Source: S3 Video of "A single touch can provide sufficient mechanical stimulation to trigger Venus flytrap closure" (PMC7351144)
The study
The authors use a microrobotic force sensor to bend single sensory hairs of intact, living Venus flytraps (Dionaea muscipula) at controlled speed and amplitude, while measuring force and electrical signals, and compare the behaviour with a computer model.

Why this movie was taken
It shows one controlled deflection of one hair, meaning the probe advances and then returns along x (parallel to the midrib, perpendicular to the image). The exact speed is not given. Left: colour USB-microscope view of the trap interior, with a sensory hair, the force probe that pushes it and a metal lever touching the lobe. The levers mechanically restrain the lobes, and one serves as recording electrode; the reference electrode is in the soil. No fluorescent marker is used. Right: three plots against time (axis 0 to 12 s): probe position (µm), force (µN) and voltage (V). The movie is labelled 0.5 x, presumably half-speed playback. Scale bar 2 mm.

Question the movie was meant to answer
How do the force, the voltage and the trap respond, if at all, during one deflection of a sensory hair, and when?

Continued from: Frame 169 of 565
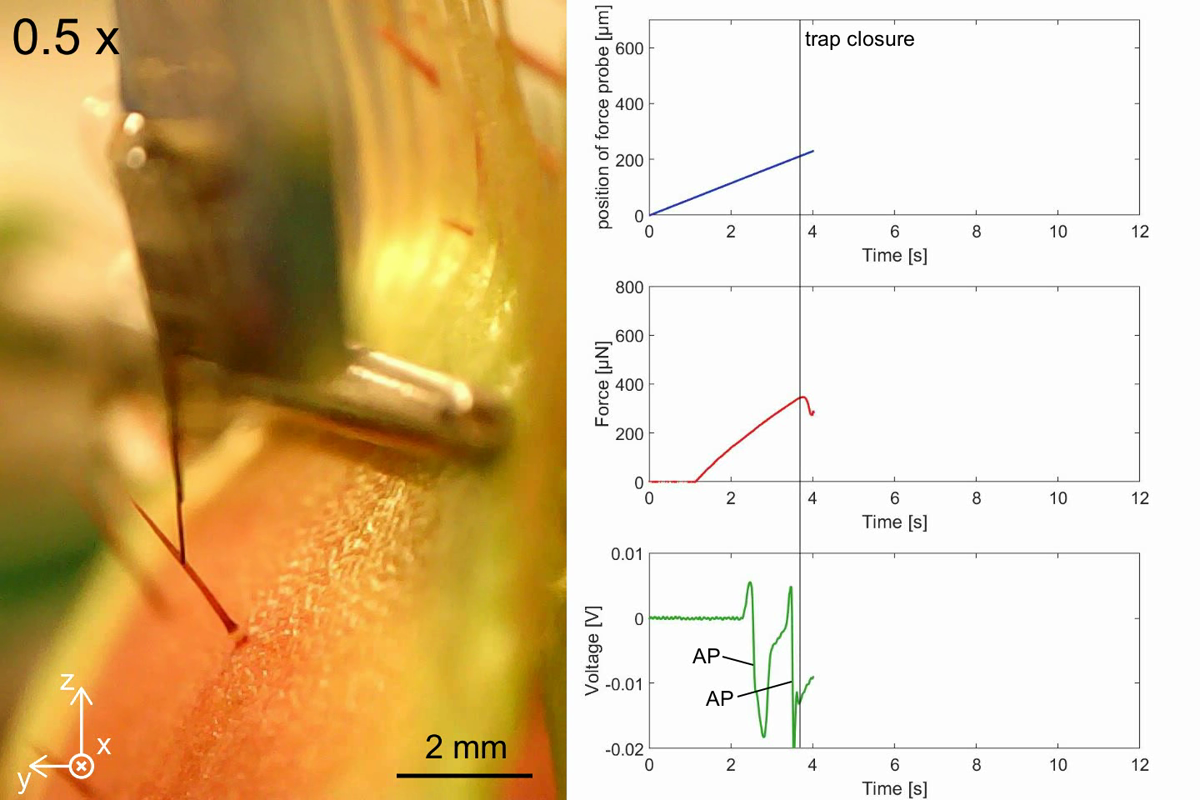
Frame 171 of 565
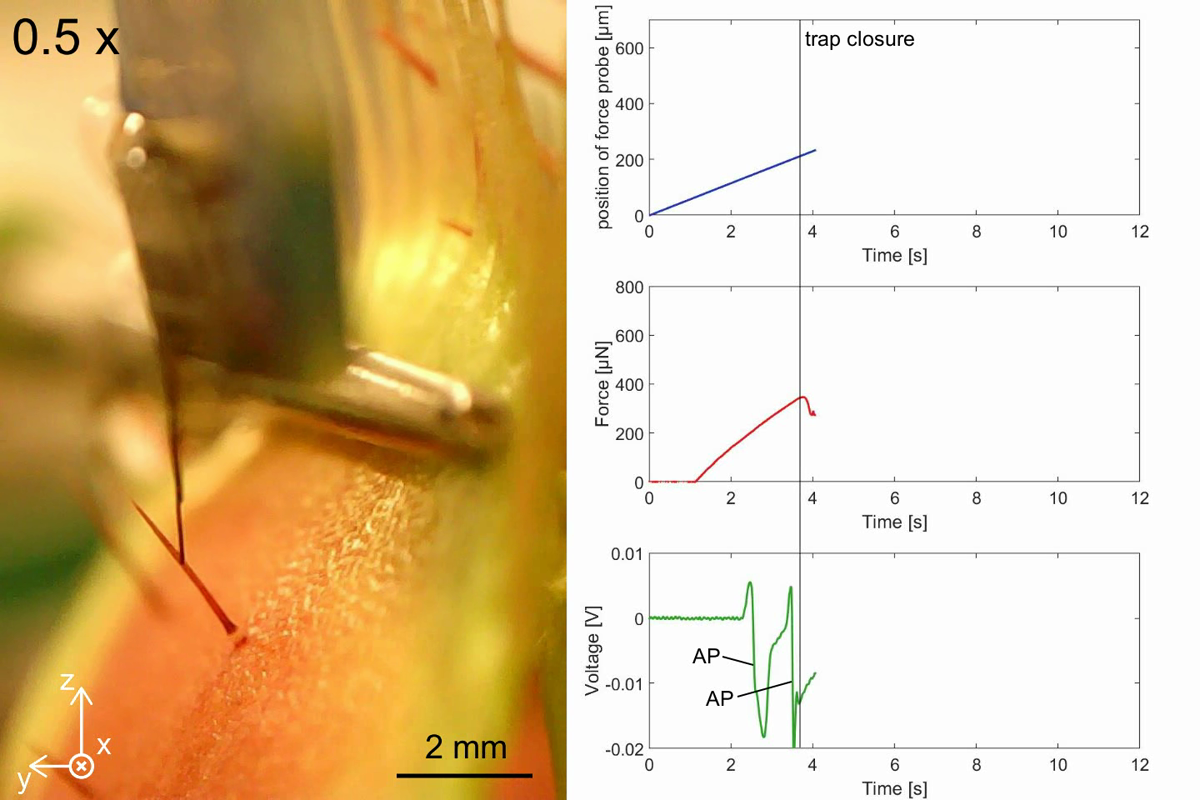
The trap is still closing against its restraint, and the reloading of the hair's base lasted only a few hundredths of a second. Force slips from about 285-290 back to roughly 270-275 µN while the probe advances another 3 µm. At the earlier stiffness, that needs about 10 µm of fresh relief at the contact point, much less than in the first fall. A fresh view of the lobe supplies a source for it: the hair's foot has moved about 0.02 mm further and the lobe's far edge about 0.06 mm, slower than during the main jerk. The lever is being carried along with the tissue.

The rebound and smaller fall look like a brief, damped wobble, perhaps of the elastically loaded lobe against its yielding restraint, though closure in small steps, ringing of the probe or a slight slip along the shaft would look similar. The camera is too slow to separate these.

Voltage creeps up to between −9 and −8 mV, continuing its slow recovery. The fluctuating load has triggered no third action potential, and the membrane may still be partly refractory.

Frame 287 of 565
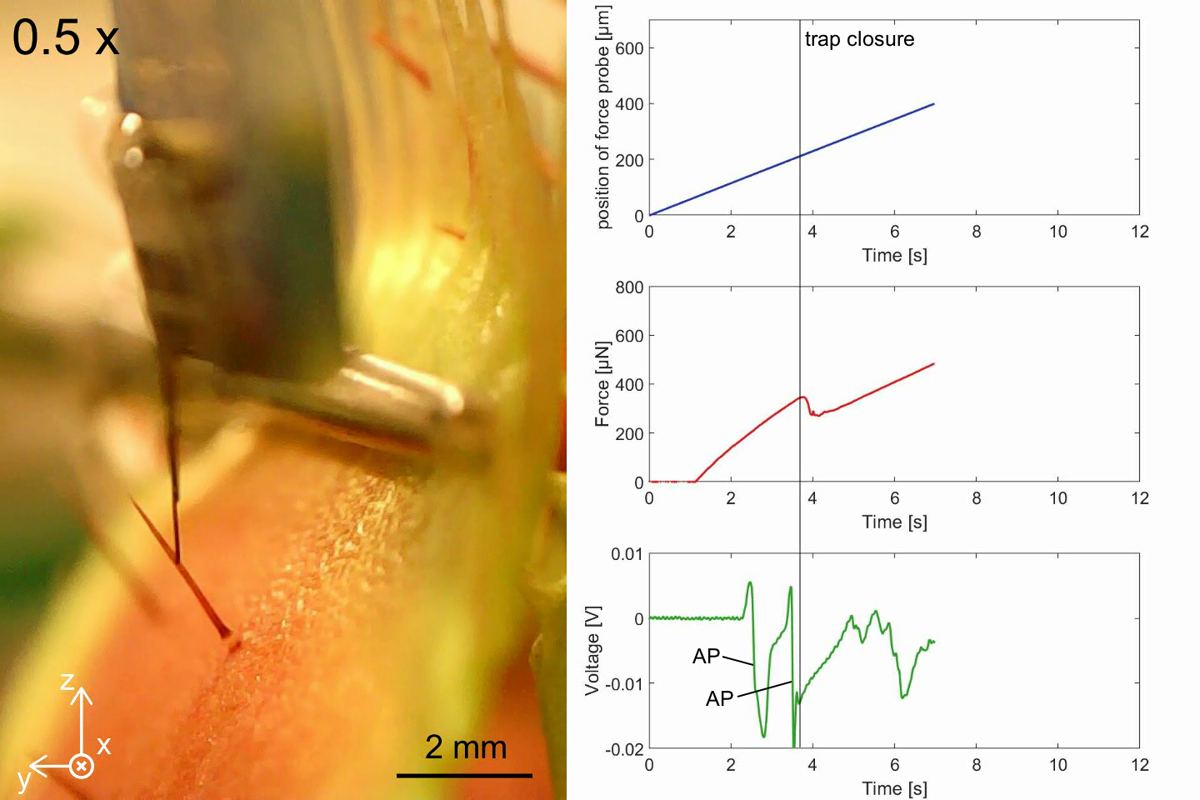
The trap's fast closing jerk is over, and the lobe now yields ever more slowly, taking the lever with it, while the hair's base is loaded past its earlier peak. Force settles near 270 µN until about 4.2 s, then climbs smoothly to about 485 µN at 400 µm, so the hair is still held on the probe. The rise is only about 1.4 µN/µm, against roughly 2 just before closure, perhaps because the lobe creeps with the push, the hinge relaxes, or the contact point has changed. Over these three seconds the hair's foot has shifted by about 0.1 mm, the lobe's far edge by nearly 0.3 mm and the lever by about 0.1 mm, most of it in the first second.

Voltage recovers to near zero by about 5 s, wobbles, then dips to −12 mV near 6.2 s and partly recovers. The continuing stretch could have fired a weaker third action potential, but the dip lacks the earlier large positive peak and is not marked as one. A shifting electrode contact remains possible, although neither the force nor the lobe shows a jerk at that moment.

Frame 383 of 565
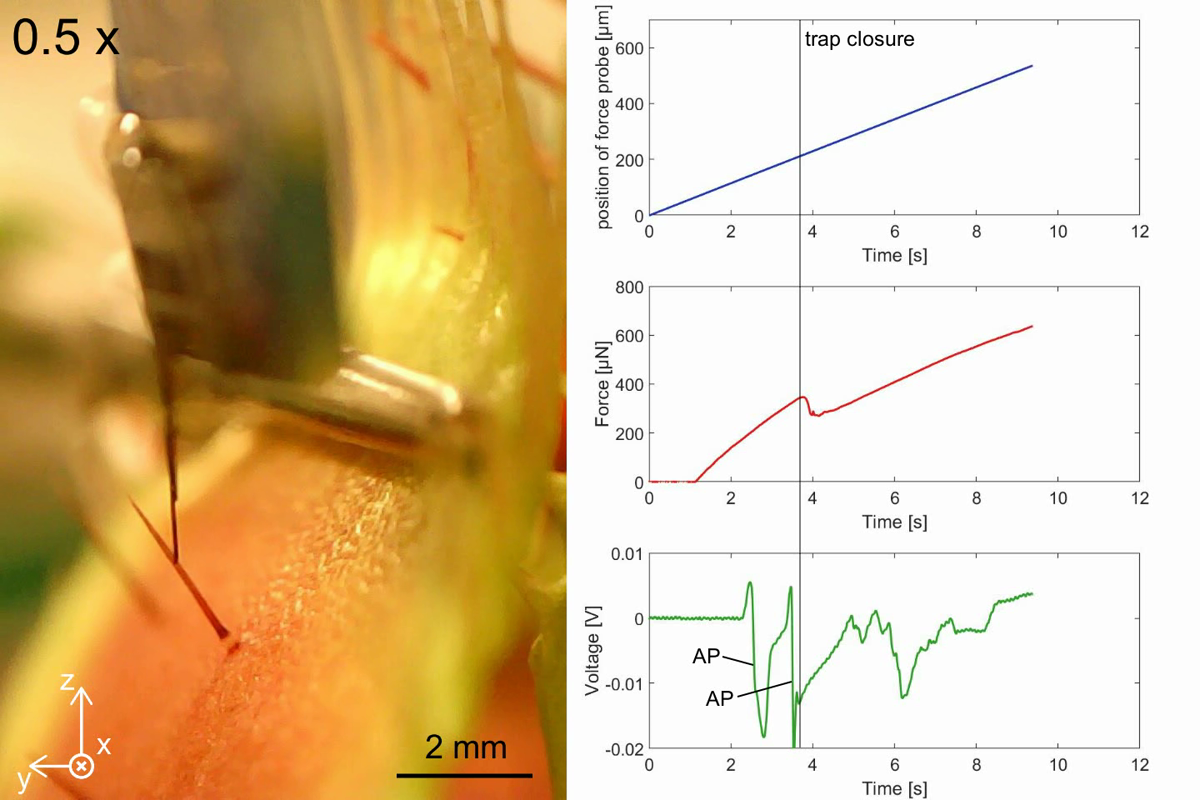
The hair's base is still being bent further, but the trap has fired no clear third action potential, and the lobe now only creeps. Force rises smoothly to about 635 µN as the probe reaches about 535 µm, roughly 470 µm past contact, so the hair is probably tilted by up to about 20°. The rise has eased to about 1.1 µN/µm, which fits stress relaxation in the hinge cells, the changing geometry of a tilted lever, or slow yielding of the lobe. The hair's foot has drifted only about 0.03 mm and the lobe's far edge about 0.06 mm in over two seconds, and the steady force gives no sign of another jerk or of the hair breaking or slipping free.

The dip near 6.2 s took about a second to recover. That is slower than the first labelled spike but similar to the second, so recovery speed does not settle whether it was a third action potential. Voltage then pauses near −2 mV and steps up to about +4 mV after 8.2 s. With no downstroke following, slow depolarisation or electrode drift is likelier than a spike. Perhaps the sensory cells have adapted or become less excitable, but a surface electrode cannot show their receptor potential directly.

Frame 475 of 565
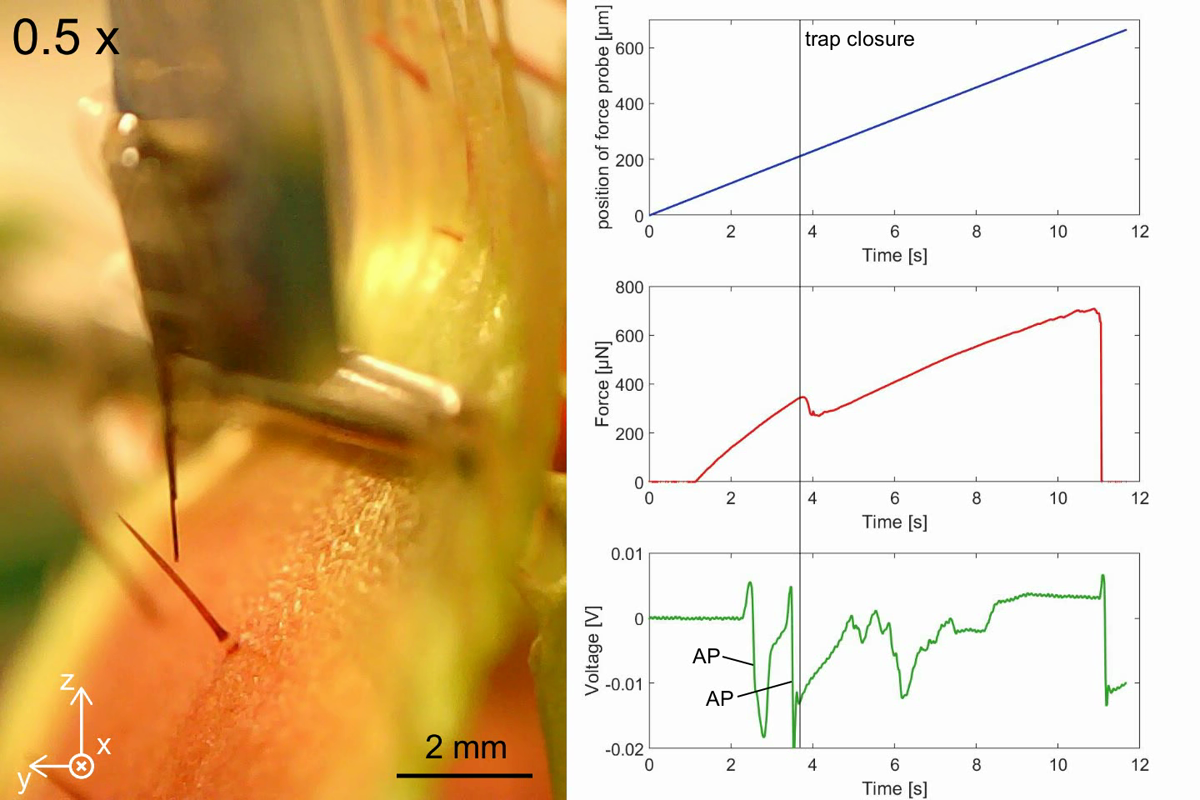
The hair has slipped off the probe and sprung back, abruptly unloading its sensory base. Force flattens and wavers near 700 µN from about 10.4 s, perhaps as the shaft slides toward the probe tip, then drops to zero at about 11.05 s while the probe still advances, so this is not the return stroke. The shaft remains straight and attached to its foot but now lies clear of the probe tip. So complete a loss strengthens the view that the smaller dip at closure came mainly from lobe motion.

Voltage, steady near +3.5 mV for two seconds, jumps to about +6.5 mV and plunges to −13 mV within about 0.15 s of release, then regains only about 3 mV. The plunge is as abrupt as that of the second action potential, so recoil may have fired a third, perhaps by restretching sensory cells as the hair rebounded. However, the jump takes no more than about 0.05 s, against 0.15-0.2 s for the labelled upstrokes, and coincides with the recoil, which favours a movement artefact. The event is unlabelled. The restrained lobe shows no new closing step.

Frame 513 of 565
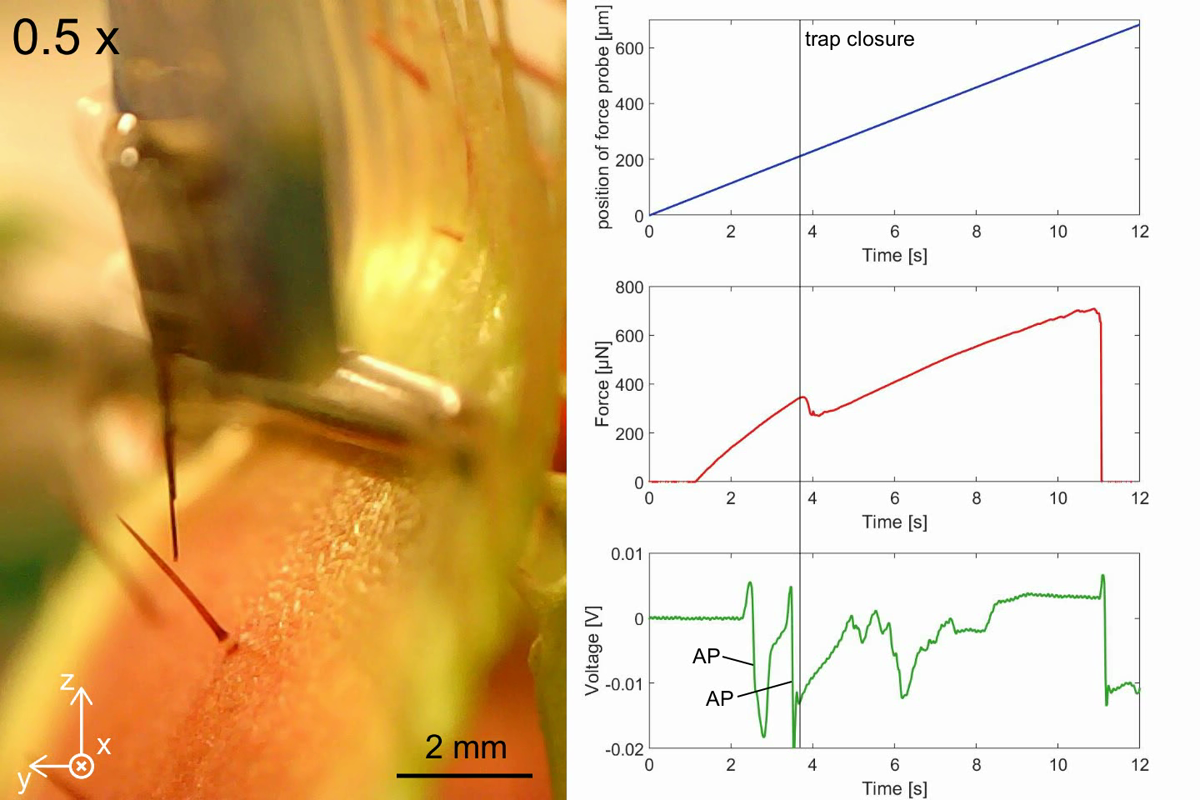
The trap's sensory hair stays unloaded and at rest, but the lobe's voltage has not recovered as it would after a typical action potential. After release, force remains at zero while voltage only creeps from −13 to about −10 mV, then slips to −11 mV by 12 s. About 0.8 s after the downstroke that is little recovery: the first action potential regained most of its swing in 0.3 s, and the second, though slower, kept climbing. A shifted electrode contact as the hair recoiled is at least as likely as a spike, although a third action potential with slow repolarisation remains possible.

The hair stands straight on its foot, so the large bend did not visibly break its hinge. The probe was still advancing, at about 685 µm, when the traces ended, so no return stroke was recorded: the hair unloaded itself. The restrained lobe shows no clear further movement.

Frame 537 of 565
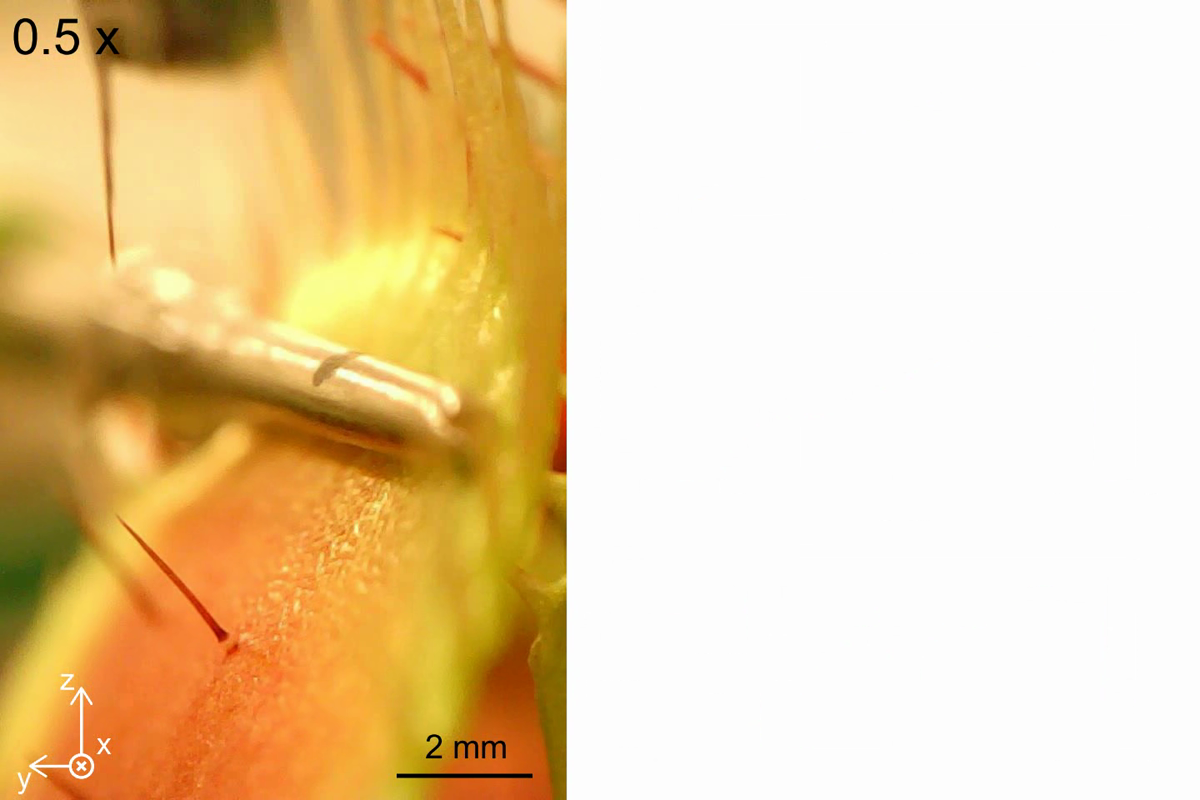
The sensory hair is now completely free, and the trap stays held open although closure was marked long before. The probe lifts several millimetres away from the lobe, yet the hair keeps the same upright posture and angle to its foot. This agrees with the zero force after release: the probe was no longer holding the hair up, and the shaft had already sprung back by itself. The hinge therefore shows no obvious lasting bend after the large deflection, although this says nothing about whether its sensory cells can still signal.

The lobe does not visibly shift as the probe leaves, so the probe was not what kept it open. The lever still lies across it and probably opposes the closing force, which remains untested until that restraint is removed. With the plots gone, whether the voltage recovered, or a third action potential followed release, stays unresolved.

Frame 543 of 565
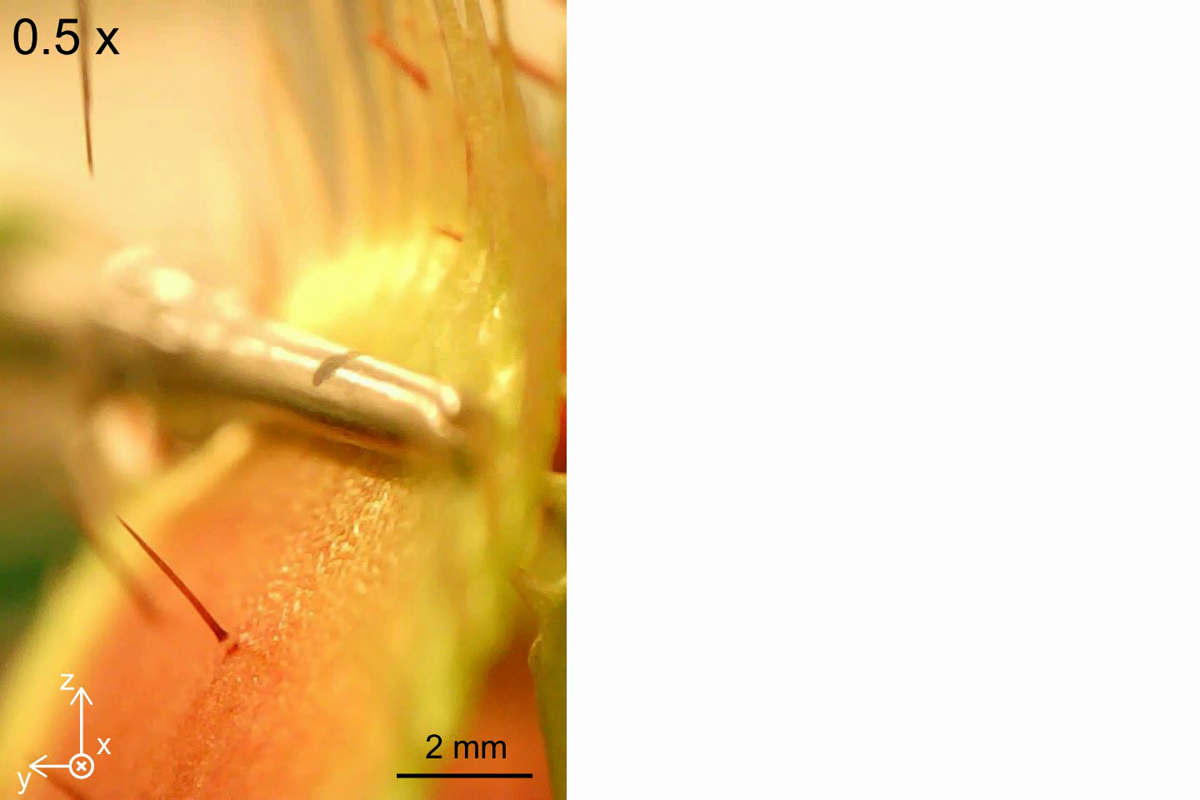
The trap did not visibly change. The hair keeps its angle to the lobe and its foot stays in place, while the lobe holds its position against the lever as the probe draws back by roughly another millimetre. With the probe well clear, neither the hair nor the lobe shows any delayed mechanical response to the deflection.

This stillness does not mean the lobe is relaxed. In unrestrained traps, two action potentials are followed by water movement and release of stored elastic stress that flip the lobe's curvature. Here the marked closure gave only a small shift, so the lobe is probably still pressing against the lever. Alternatively, the response was weak or has already dissipated. A held lobe would look the same in either case, and only removing the lever could separate them.

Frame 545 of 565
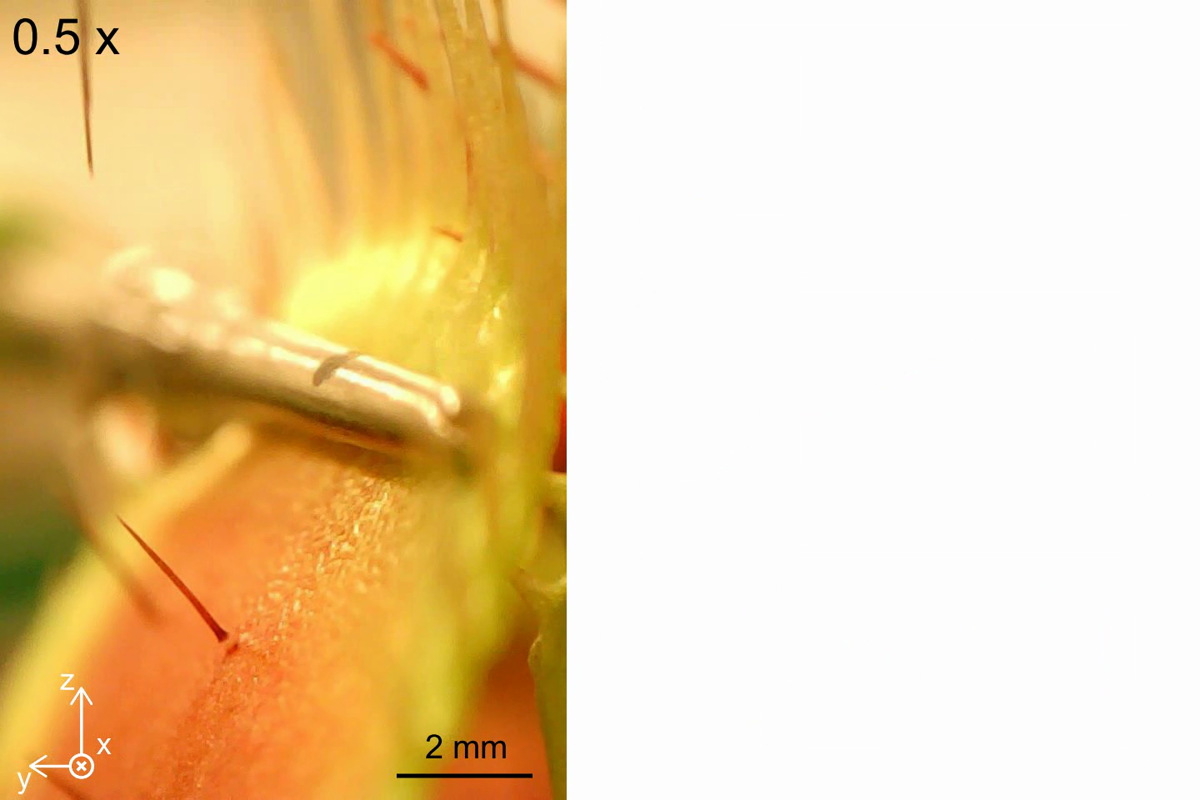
The trap shows nothing new. The hair, its foot, the lobe, the lever and the probe tip all look exactly as before, because the camera has probably not delivered a fresh picture in the roughly 0.05 s of real time since the last view. The sameness therefore cannot show whether the probe has stopped or the lobe is still.

The probe tip was already several millimetres clear of the hair, so the sensory cells receive no further push from it. Slow changes in turgor, or calcium lingering from the two action potentials, could not be seen in any case, and without a voltage trace the electrical state of the lobe remains unknown.

